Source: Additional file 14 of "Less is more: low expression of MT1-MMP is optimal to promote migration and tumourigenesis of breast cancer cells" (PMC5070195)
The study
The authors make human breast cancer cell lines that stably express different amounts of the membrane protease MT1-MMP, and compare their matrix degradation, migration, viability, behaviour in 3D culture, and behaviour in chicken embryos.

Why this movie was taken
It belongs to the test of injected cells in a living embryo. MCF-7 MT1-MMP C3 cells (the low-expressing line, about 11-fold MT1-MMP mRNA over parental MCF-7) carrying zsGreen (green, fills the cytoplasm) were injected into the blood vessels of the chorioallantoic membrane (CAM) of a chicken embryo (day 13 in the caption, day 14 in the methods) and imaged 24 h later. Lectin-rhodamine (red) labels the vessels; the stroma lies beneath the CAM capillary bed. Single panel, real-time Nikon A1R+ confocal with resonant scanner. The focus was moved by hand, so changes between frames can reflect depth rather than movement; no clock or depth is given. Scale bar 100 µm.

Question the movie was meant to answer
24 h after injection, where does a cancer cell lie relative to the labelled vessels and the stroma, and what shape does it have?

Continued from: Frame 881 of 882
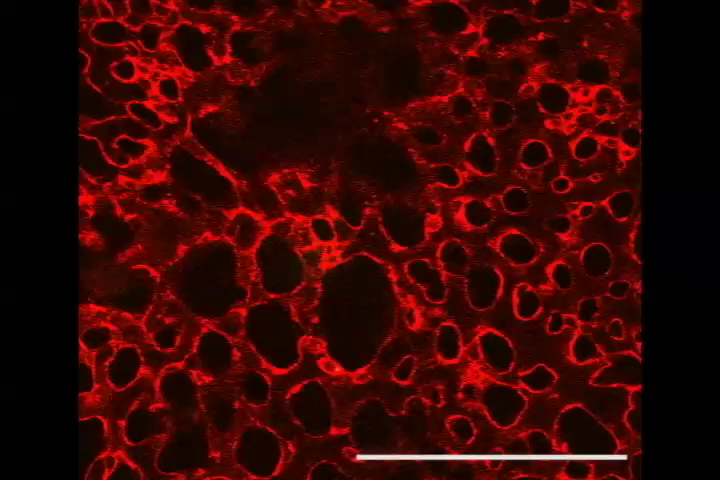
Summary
The chorioallantoic membrane carries blood through a capillary sheet pierced by tissue pillars, with larger vessels below. Frames 1–103 show this plexus and only a hint of the zsGreen-filled MCF-7 cell. Blood is moving there: a lectin-rimmed body about 6 by 12 µm, probably a blood cell, slips free and travels about 37 µm (frames 27–41), and another crosses well over 100 µm (frames 95–123). As the focus deepens, two lobes appear near the sheet's stromal face (frames 131–213) and join into a notched body beside a vessel junction (frame 263). Deeper still, a smooth, rounded part about 15 µm across lies within a vessel 30–37 µm wide (frames 373–593), next to lectin-labelled material. The focus then returns: the rounded part meets the wall and outer lobes (frame 703), the lobes narrow to tips (frames 775–797), and the capillary endothelium closes over them (frames 809–881).

Matching shapes on both passes make depth the main cause of change in the cell. No migration, division or vessel remodelling is evident, but a real-time recording is probably too brief to show slow movement. MT1-MMP cleaves matrix proteins, but its activity is not visible here.

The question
Partly answered. At 24 h, the cell most likely straddles the wall of a vessel beneath the capillary plexus. Its rounded part lies in the lumen (frames 373–593), while two lobes and a thin process lie on the plexus side, probably in perivascular stroma (frames 213–345 and 691–797). The lobes join the rounded part most firmly at frame 263 and frames 731–761; the process runs unbroken from it past the lectin-labelled wall around frames 327 and 703.

The luminal position is clear; the stromal position is less so. No complete lectin rim encloses the lobes, but poorly labelled endothelium, a capillary mouth or two touching cells could look similar. The movie therefore supports partial extravasation without proving it, and shows neither full exit nor deep stromal invasion.

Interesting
1. The luminal part is smooth and round, while the outer part is lobed. Contact with matrix or squeezing through the wall could shape the outer part. Other breast cancer cells in this membrane push protrusions through the endothelium before following them out (PMC6756237). I am moderately confident of the contrast, less of its cause. A calibrated z-stack with membrane, nuclear and basement-membrane labels, without saturated zsGreen, would test for one cell crossing the wall.

2. The cell stays in a vessel wider than its rounded part, and holds within about 0.3 µm while a lectin-labelled clump in the same lumen sways by 1–2 µm (frames 441–625). With blood moving in the plexus, this suggests the cell is held, by adhesion, its outer part or the lectin-labelled wedge. The difference in motion is clear; the anchor is a guess, and flow past the cell itself was not seen. Tracer beads, with thrombocyte, leukocyte and fibrin labels, would separate these.

3. Two tips, about 14 µm apart, end near the underside of the capillary sheet. The cell may probe the perivascular space or enter capillaries from below. Confidence is low to moderate. Timed z-stacks with endothelial-junction labelling, comparing parental and catalytically inactive MT1-MMP cells, would test probing, entry and protease dependence.

